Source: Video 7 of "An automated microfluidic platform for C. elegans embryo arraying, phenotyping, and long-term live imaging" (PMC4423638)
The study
The authors built a microfluidic chip in which C. elegans worms are cultured and their naturally laid eggs are carried by flow into small PDMS micro-incubators, one embryo each, for long-term imaging. They use it to study morphogenesis, mitochondrial biogenesis and the mitochondrial stress response in embryos.

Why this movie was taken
It follows mitochondria in one tissue of a single embryo held in an incubator. The strain is Pmyo-3::mito::gfp (SJ4103), with GFP targeted to the mitochondria of body wall muscle cells. Each panel merges brightfield (grey) with fluorescence (green). The two panels appear to show the same embryo with different fluorescence exposures: 85 ms (left) and 15 ms (right), as labelled. Images are from a single focal plane (63x, NA 1.4 oil objective); some green may be background autofluorescence. The printed clock runs from 00:00 to 10:00 hours, with about 15 min between frames. Scale bar 10 µm.

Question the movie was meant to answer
Can mitochondrial GFP in body wall muscle be detected in a developing embryo, and if so, when, where and how strongly?

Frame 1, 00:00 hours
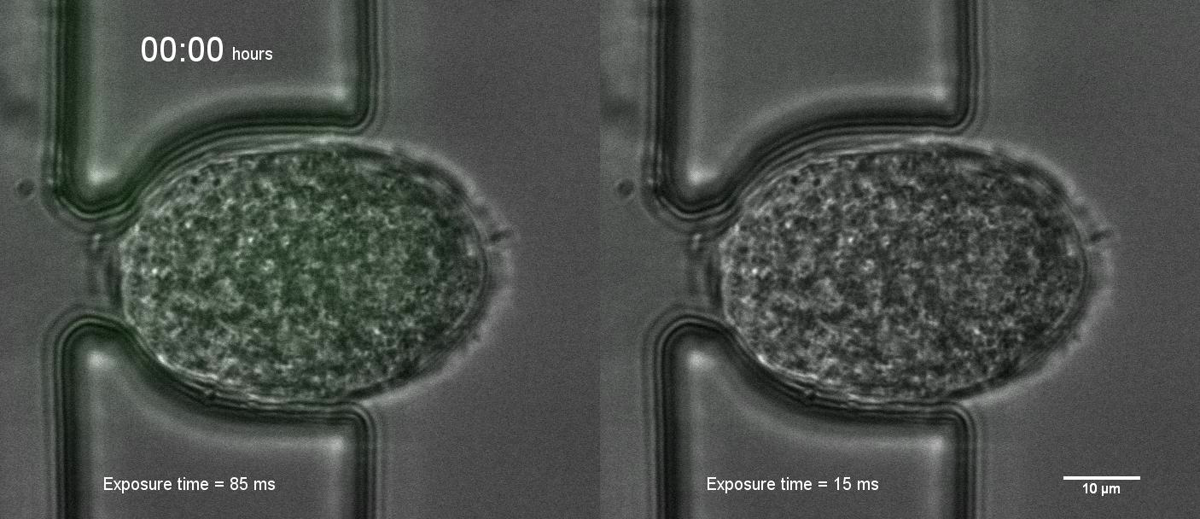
A *C. elegans* embryo builds its body inside a rigid eggshell, fuelled by maternal yolk, so it must divide, sort its cells and later fold and elongate within a fixed volume. Among its products are the body wall muscles: 81 cells made before hatching, which in other work settle into four bands under the epidermis and begin contracting partway through elongation, after about 1.7- to 1.8-fold length [PMC11189629]. As these cells differentiate they switch on *myo-3*, which encodes a muscle myosin heavy chain. Here the *myo-3* promoter drives GFP carrying a mitochondrial targeting signal, so a muscle cell must both activate the gene and import the protein into its mitochondria before the organelles light up. The experiment asks when and where that happens, and how strongly.

At present the embryo is a compact, granular mass of cells almost filling its shell, with no fold, tail or pharynx discernible. It is probably still before morphogenesis, around gastrulation, though this single plane cannot fix the stage. Muscle mitochondria are not yet detectable: the long exposure gives only a diffuse central haze without threads, puncta or muscle bands, and the short exposure shows essentially nothing. Yolk or gut-lineage autofluorescence, or uneven background that also tints the chamber wall, explains this haze better than reporter expression.

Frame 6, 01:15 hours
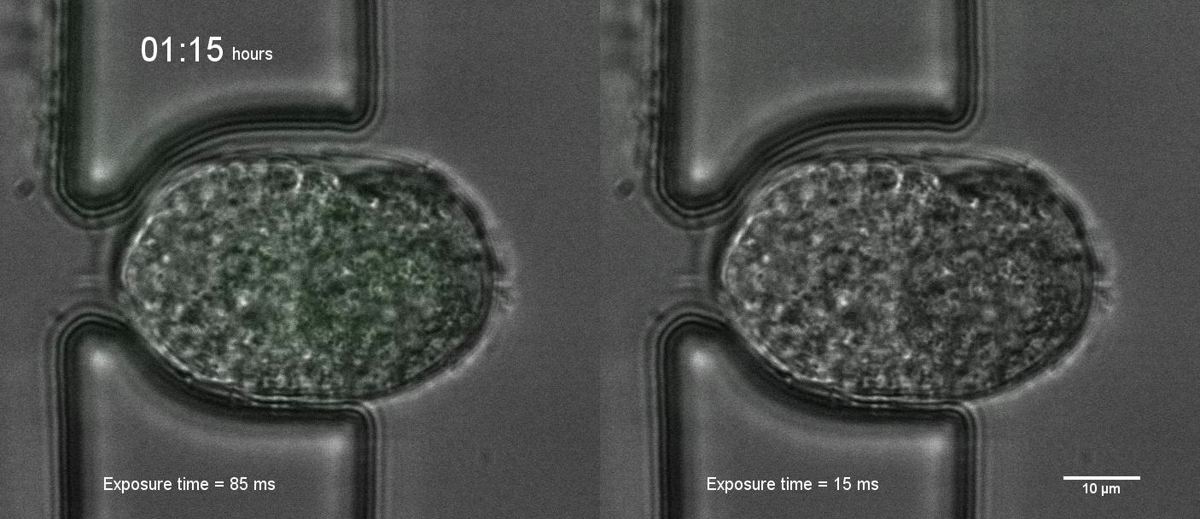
The embryo is probably starting morphogenesis. After nearly an hour as a smooth ovoid, it pulls away from the eggshell along one flank, faintly at 01:00 and clearly by 01:15, leaving a shallow indentation bordered by small rounded cells. This fits the approach to lima-bean stage, when in other work epidermal cells spread ventrally over neuroblasts and actomyosin contraction helps close the belly. The notch would then be ventral, although one plane shows neither epidermal edges nor closure, and the embryo may also have rotated. If so, the movie began late in gastrulation.

Muscle mitochondria remain undetectable: there are still no threads, puncta or bands, and the short exposure is essentially blank. The long-exposure haze fades instead of rising. It falls by more than half beside the narrow opening, where the chamber wall's tint fades just as much, but by only about a fifth in the middle and farther half of the embryo. A background that fades, perhaps by bleaching, therefore accounts for much of the early haze. What is left lies in the embryo itself, where yolk or gut-lineage autofluorescence is a likely source, and it gives no sign that *myo-3* has switched on.

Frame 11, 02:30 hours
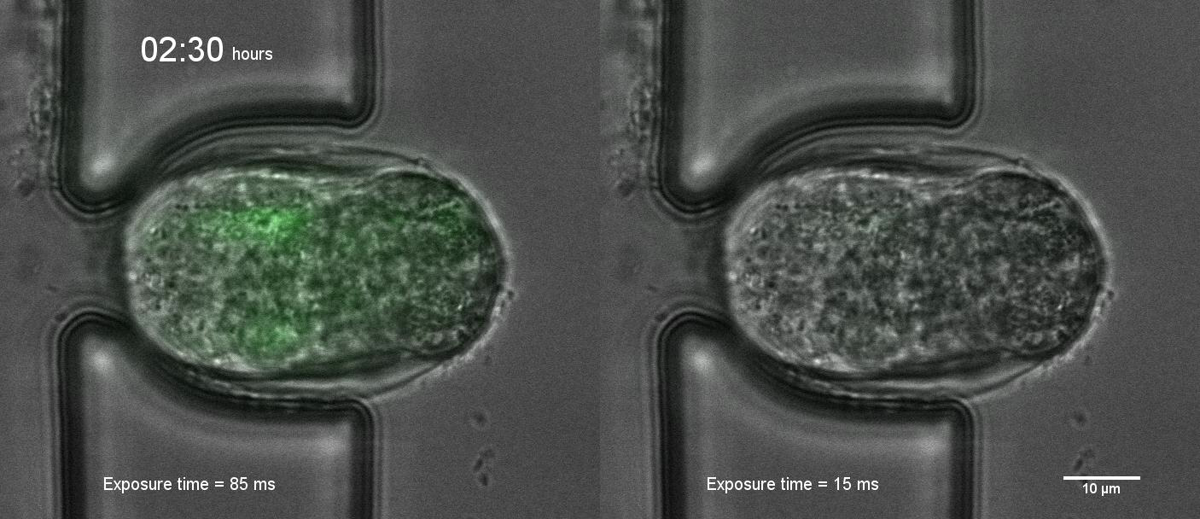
The muscle cells are now probably making the reporter and importing it into their mitochondria. Two paired patches, hinted at by 01:30 and distinct by 01:45, brighten together on either side of the midline, and one lengthens along the body axis by 02:30. This paired, localised rise fits left and right muscle groups better than gut autofluorescence. The diffuse signal between the patches also rises, and it nearly doubles in the farther half, where the early haze had been fading. More muscle switching on out of focus, or light scattered from the bright patches, explains that rise better than gut alone. Individual mitochondria are not resolved, and the short exposure shows only a faint signal, so reporter levels remain low.

Meanwhile the embryo bends and narrows: the notch deepens into a crease across its width by 01:30–01:45, then smooths into a waist. Lima-bean to comma stage seems likely, with the head probably toward the narrow opening. Epidermal actomyosin contraction would explain the narrowing. The paired muscle signal suggests a roughly dorsal or ventral view, so the crease's changing appearance may partly reflect rotation; the earlier notch cannot be firmly called ventral.

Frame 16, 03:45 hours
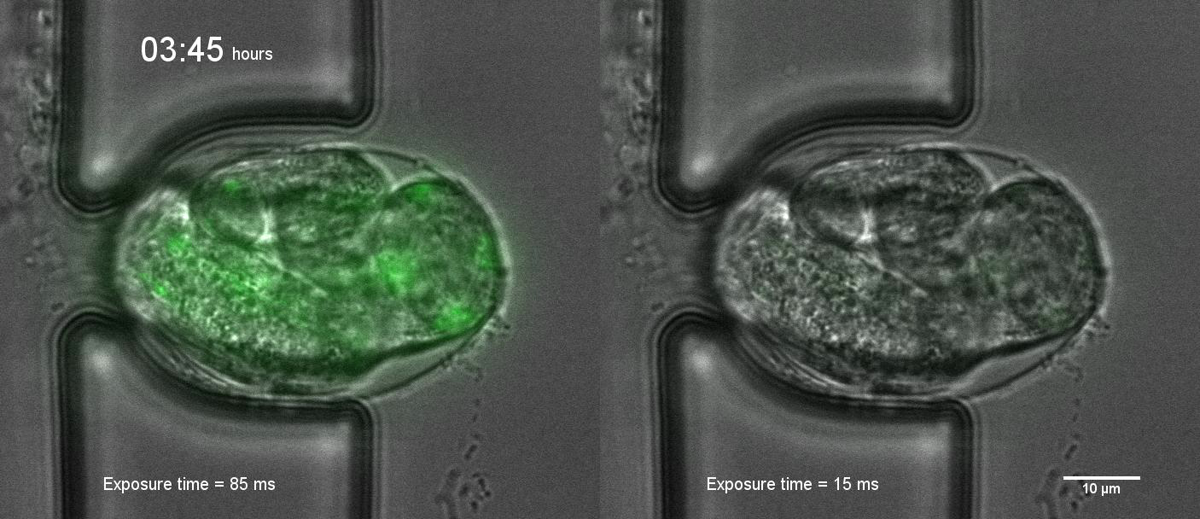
The embryo has elongated and folded back on itself, and its muscles have probably begun to work. A deep notch sets off a rounded lobe at 03:00, and by 03:15 a blunt body end lies doubled back beside the narrow opening, suggesting about 1.5- to 2-fold stage. Epidermal actomyosin, squeezing the circumference, probably drives this lengthening. The fold then appears on opposite flanks, lower at 03:15–03:30 and upper at 03:45, so the embryo is rolling. In other work such movement begins once muscle contracts, though 15-minute sampling cannot show individual twitches.

The muscle cells are accumulating more mitochondrial GFP. Their diffuse patches become discrete bright clusters by 03:30. At 03:45 four clusters ring the rounded bend at the far end, probably the four muscle quadrants cut in cross-section. Rolling moves muscle through focus, so brightness is not purely expression. Speckles in the granular region near the opening may include gut autofluorescence. The short exposure remains faint.

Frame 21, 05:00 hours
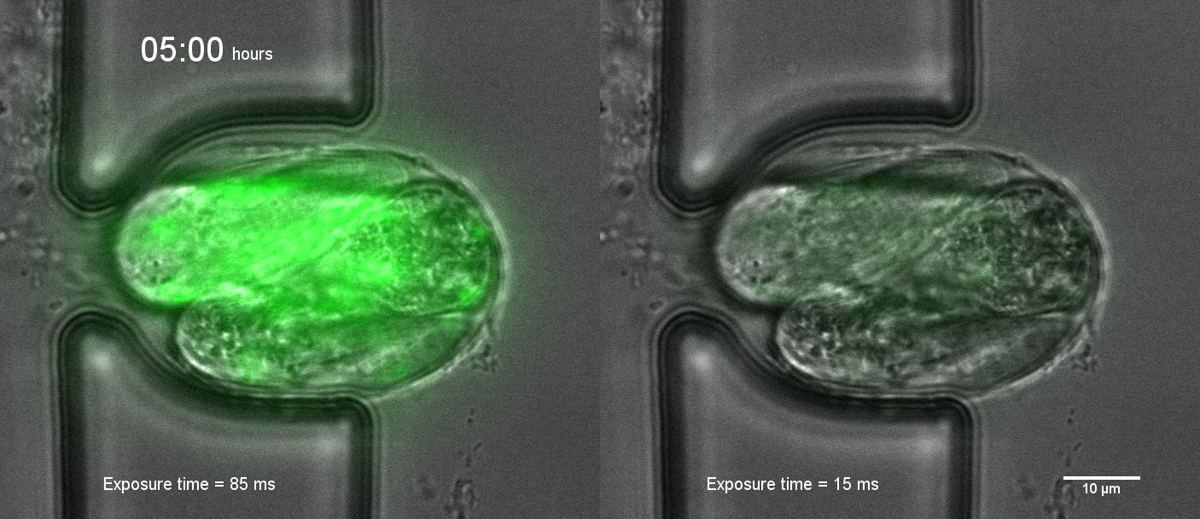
The embryo's muscles are now probably moving the whole body while it continues to elongate. Its folds hold roughly the same arrangement at 04:00, then change with every frame: crossed by a deep groove at 04:15, two long parallel limbs at 04:30, and several segments with two rounded profiles at 04:45. A much smaller rounded tip with a bright spot, about 3 µm across, sits at the far end at 04:45 and is probably the tapering tail. This suggests the embryo has passed two-fold and is heading toward three-fold. In other work, embryos lacking functional muscle arrest at two-fold [PMC3419604], because muscle pulling through epidermal attachments helps drive further lengthening.

The muscle cells are also accumulating more mitochondrial GFP. At 04:45 one rounded profile has bright spots near its rim and a dim granular core, as expected for muscle under the epidermis surrounding gut. By 05:00 bright streaks run obliquely along a body segment, probably muscle bands lying along the focal plane. Their sharpness owes something to orientation, but signal summed over the whole body rises in every frame through the changing postures and more than doubles from 03:45 to 05:00, in both exposures. That points to real accumulation. Individual mitochondria remain unresolved.

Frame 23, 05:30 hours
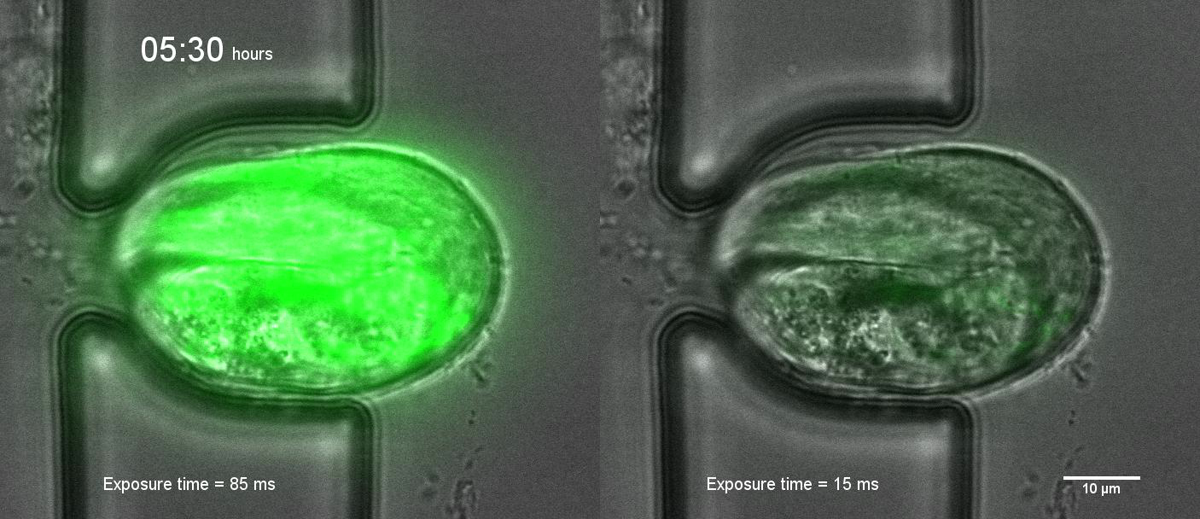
The embryo has probably reached about three-fold length and packed itself into an ordered coil. By 05:15 the crossed folds of 05:00 have been replaced by long, roughly parallel limbs: an outer one curves around the far end, and a granular one, probably containing gut, lies along the opposite flank. This fits an elongated body that muscle contraction can still rearrange within 15 minutes. The layout then largely persists at 05:30, although pauses or twitches between frames would be missed.

The muscle cells probably continue to load GFP into their mitochondria. From 05:15 to 05:30 the signal rises across several limbs with little refolding, so accumulation is a better explanation than before, although axial rotation could still bring muscle into focus. The long exposure is now close to saturation. The short exposure becomes more useful, showing a patch beside the granular gut region and small clusters at the far bend. These suit peripheral muscle, but individual mitochondria remain unresolved.

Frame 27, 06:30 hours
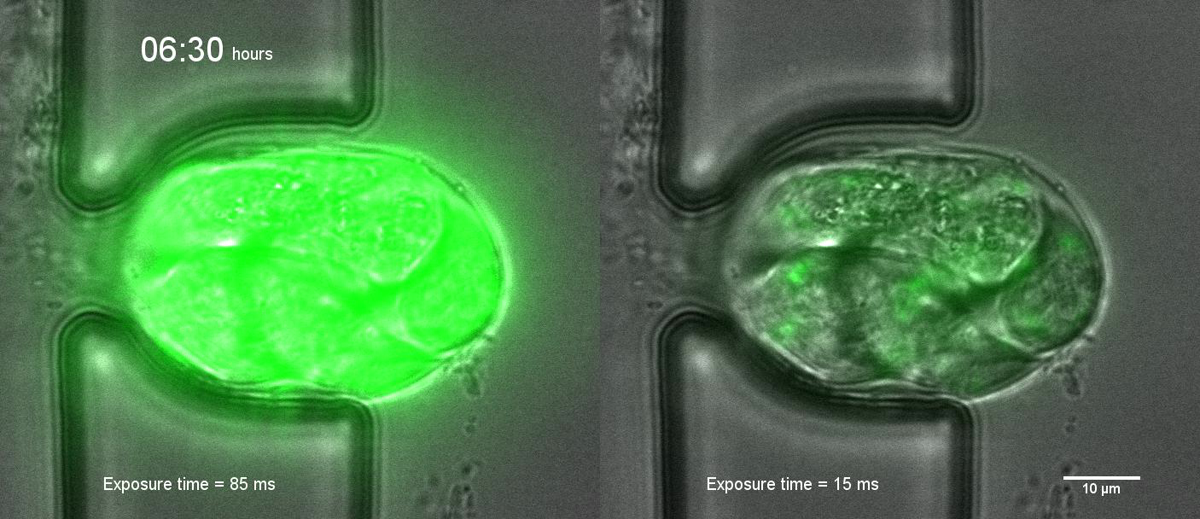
The embryo's muscles are probably keeping the folded body in vigorous motion, so the orderly coil at 05:30 was a passing posture rather than a settled arrangement. Two limbs still lie parallel at 05:45 and 06:00, but the outer limb no longer curves around the far end and granular, probably gut-containing body has moved there. A rounded profile lies across the limbs at 06:15, and by 06:30 several segments cross obliquely, with the granular region now along the opposite flank, as expected if the body slides and rolls about its long axis. Such movement needs working muscle and flexible epidermal attachments; these images cannot separate further elongation from repacking.

The muscle cells very probably hold more mitochondrial GFP. In the unsaturated short exposure, signal summed over the body climbs in every frame and roughly doubles from 05:30 to 06:30, through four different views of the body. Refolding decides which clusters look sharp, such as those at the rim of the rounded profile at 06:15 and across several segments at 06:30, but it cannot easily produce so steady a climb. The long exposure is too saturated to locate muscle, and its body-wide glow does not mean every tissue expresses the reporter.

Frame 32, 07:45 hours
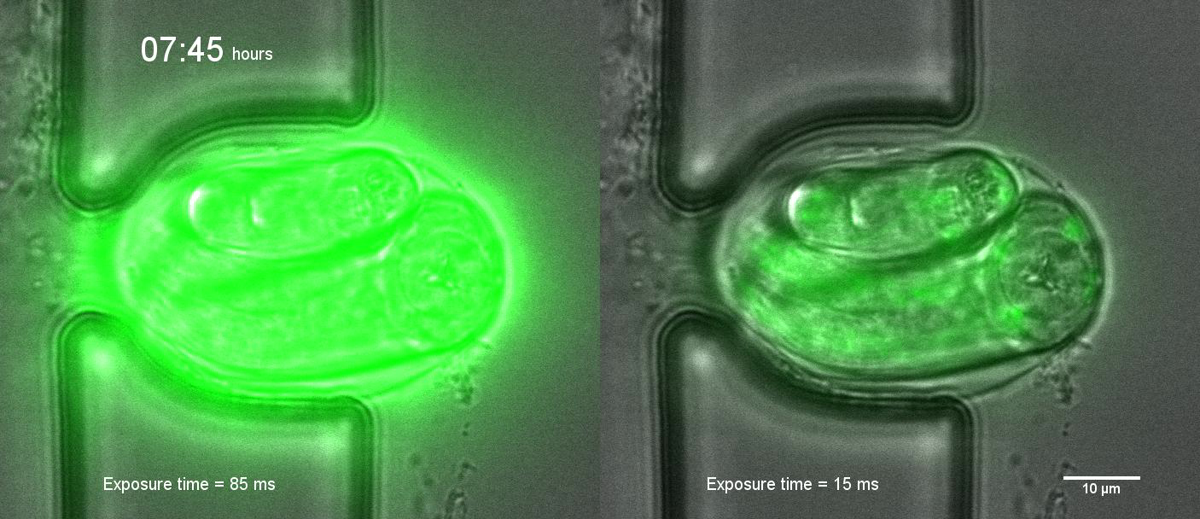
The muscle cells are probably still adding GFP to their mitochondria, and a new cross-section shows more clearly where the signal lies. Posture changes where the short exposure looks bright: a band running along one limb at 07:00, strong clusters at 07:30 and broad signal over several segments at 07:45. Summed over the body, however, it rises in every frame by nearly equal steps, about 1.7-fold from 06:30 to 07:45. The long exposure's widening halo, which depends less on the focal plane, agrees. Such even steps suggest that synthesis and import run at a roughly constant pace, well ahead of loss.

At 07:45 a round profile at the far end has a three-armed centre inside a mostly dim, circular core, with four bright spots around it near the rim. The centre is probably the pharyngeal lumen, though gut lumen is possible. Pharyngeal muscle uses other myosin genes, so a dim core ringed by four spots fits four body wall muscle quadrants.

The body takes a new posture in every frame, with its granular, probably gut-containing regions repeatedly relocating. This suggests that muscle contraction is sustained in the three-fold or "pretzel" embryo; individual mitochondria remain unresolved.

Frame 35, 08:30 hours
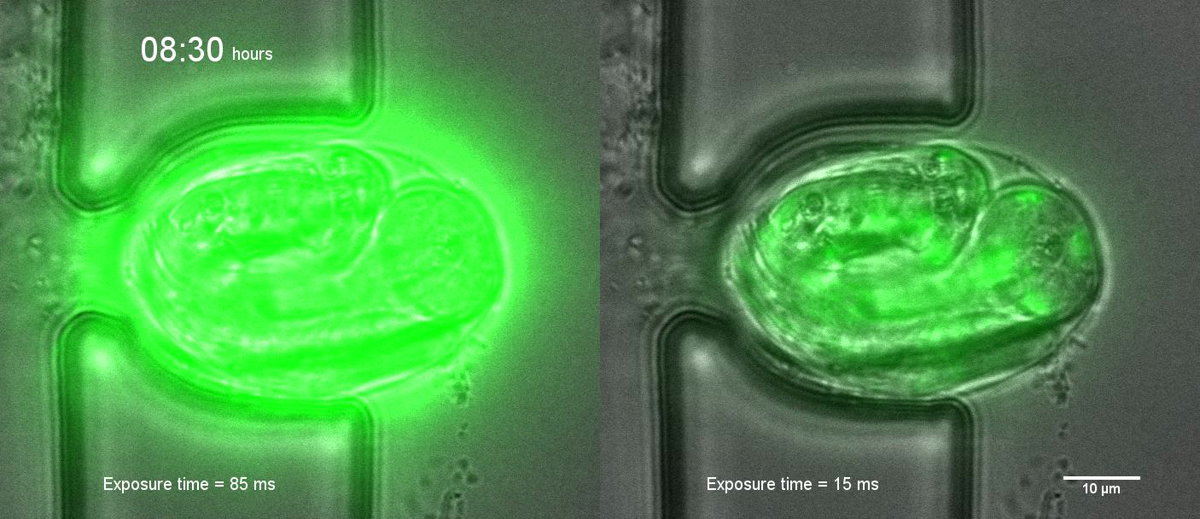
The muscle cells are still raising their mitochondrial GFP, and the latest cross-section again shows it in the pattern of the body wall. At 08:30 the rounded profile at the far end has bright clusters near its rim, roughly in four sectors, around a dimmer core with small granules. This is what four muscle quadrants surrounding gut or pharynx should look like. At 08:15 sharply defined, ring-like granules, probably intestinal yolk, lipid or gut granules, stay mostly dim in the short exposure while neighbouring patches are bright. Gut autofluorescence is therefore unlikely to supply most of this signal. The short exposure, summed over the body, rises at each of 08:00, 08:15 and 08:30, by about a fifth in all. Reporter therefore probably shows no plateau, even in the nearly finished embryo.

The muscles probably remain active: at 08:00 the limbs are laid out much as at 07:45, although the three-armed section at the far end has given way to granules, as if the body slid or rolled in place. They become sinuous folds at 08:15, then repack by 08:30. Faint transverse lines on the upper limb at 08:30 could be epidermal wrinkles on a bent body or early cuticle furrows; this plane cannot decide.

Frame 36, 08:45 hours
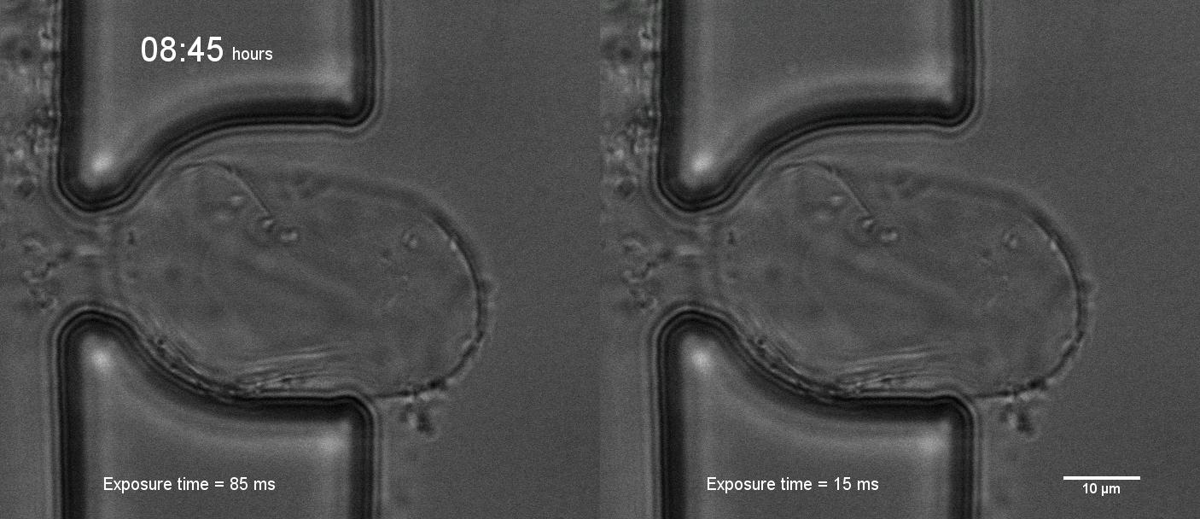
The larva has hatched: within 15 minutes the folded body has gone, leaving a nearly transparent eggshell with a few granules inside. Its wall is wrinkled along one flank, and near the narrow opening a fine edge turns inward, possibly the torn rim of the exit hole. In other work, secreted enzymes weaken the shell while the muscle-driven larva pushes against it. The escape itself fell between frames, and the larva has left the field.

The reporter signal left with the animal. Neither exposure shows fluorescence in the shell or its surroundings, so the intense late halo came from the embryo and not from the shell or chamber, assuming fluorescence was still being recorded. That does not exclude gut autofluorescence, which would leave too.

Hatching shows that the embryo completed development in the incubator, with muscle reporter detectable for roughly its last seven hours. The timing also fits a movie beginning around gastrulation.

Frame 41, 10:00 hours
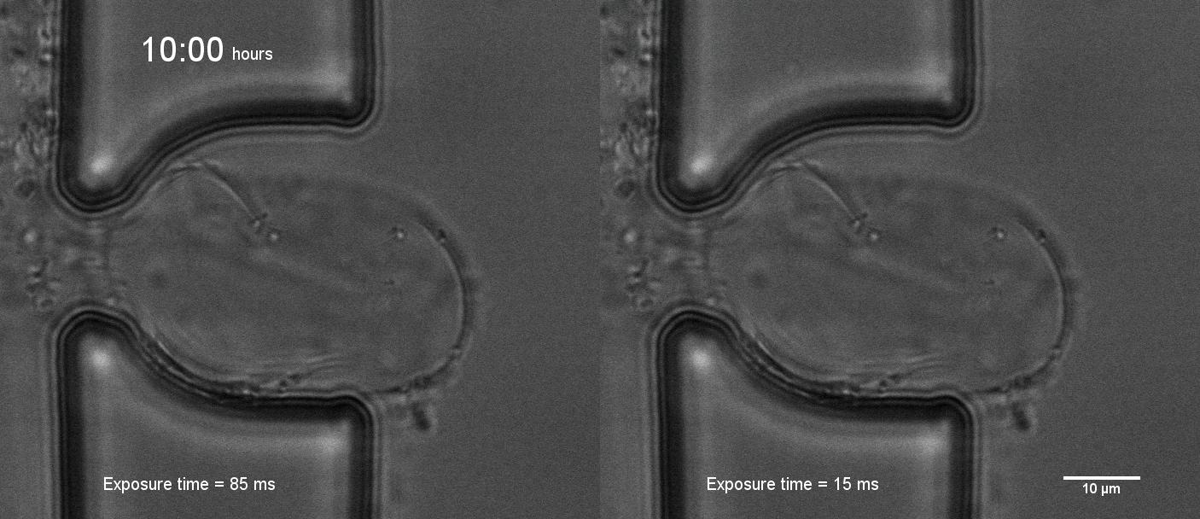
The embryo's development here is over. The larva does not return, and what remains is an inert eggshell slowly slackening now that no body props it open. Its far end draws in by roughly 2 µm between 08:45 and 10:00 while the chamber walls stay in place, and its outline fades along one flank. This is probably passive sagging or slight displacement by flow. The inward-turning edge persists and stays joined to the shell, which fits a torn exit flap, although the hole itself is still not resolved.

Neither exposure shows any fluorescence, so the shell and chamber contribute no detectable signal at this point, assuming unchanged recording and display. This does not clear background from the haze at 00:00, because the chamber wall's own tint was present then and faded over the following hours. Only the part of the haze that stayed in the embryo while that tint faded can be credited to embryo autofluorescence.

The muscle reporter was therefore detectable from about 01:30–01:45, first as paired patches, then in a body wall pattern that strengthened until hatching. Individual mitochondria were never resolved, so brightness reports GFP accumulation, not mitochondrial number or function.

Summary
The embryo turned a compact mass of cells into a moving larva inside a fixed shell. Body wall muscle cells reported their differentiation by switching on the *myo-3* promoter and, as the construct intends, importing GFP into their mitochondria. At 00:00 the embryo was probably gastrulating, without recognisable muscle signal; a faint haze faded over the first hour. It began to indent at 01:00–01:15, and paired reporter patches became distinct by 01:45 as it bent and narrowed, probably under epidermal actomyosin tension. By 03:15–03:45 it had folded to about 1.5- to 2-fold and was rolling, with signal in discrete clusters. From 04:15 it changed posture repeatedly, probably through muscle contraction, and reached about three-fold near 05:15–05:30. Rolling and refolding changed which clusters were in focus, but whole-body signal in the short exposure rose in every frame from 02:00 to 08:30. At 07:45 four bright spots lay around a dim core with a three-armed centre, probably pharynx, and at 08:30 a similar pattern recurred. The larva hatched between 08:30 and 08:45, leaving a non-fluorescent shell that slackened slightly by 10:00.

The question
Partly. Reporter signal in a body wall muscle pattern is clearly detectable in the developing embryo. Onset is approximate: paired patches are hinted at by 01:30 and distinct by 01:45, but a diffuse haze, partly background, was already present at 00:00. Location is best supported by four clusters at 03:45 in the long exposure and by four-part rims around a dim core at 07:45 and 08:30 in the short exposure. In the short exposure, strength rises from near-invisible to strong without a plateau: it roughly doubles from 05:30 to 06:30 and doubles again by 08:30, while the long exposure nears saturation by 05:30. These are displayed values from one plane with out-of-focus light and no non-transgenic control, so they give a reliable trend but not absolute amounts. Individual mitochondria are unresolved, so brightness does not measure their number or function.

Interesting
First, GFP accumulates smoothly across the start of movement. Whole-body signal roughly doubles to triples each hour from 02:45 to 05:45, then climbs by nearly equal steps until hatching, with no jump when posture begins changing repeatedly at 04:15. This favours a shared programme of muscle maturation over contraction acting as a switch. Confidence in the smooth rise is moderate to high, in that interpretation low. Compare total z-stack signal in paralysed and normal embryos, with *myo-3*-driven cytosolic GFP as a promoter control.

Second, the first patches appear paired across the midline and brighten in parallel, suggesting that left and right muscle groups activate the reporter almost together. Confidence is low to moderate, because 15-minute sampling and rotation could hide a lag. Fast, low-dose volumetric imaging with a muscle nuclear marker and lineage tracing would test this.

Third, the early haze fades before muscle signal appears, along with a tint on the chamber wall, but much less in the middle and farther half of the embryo. A fading background, perhaps bleaching, may overlie gut-lineage or yolk autofluorescence. Confidence is moderate for two components, low for gut. Image non-transgenic siblings and empty incubators, separate signals spectrally and use an intestinal nuclear marker.

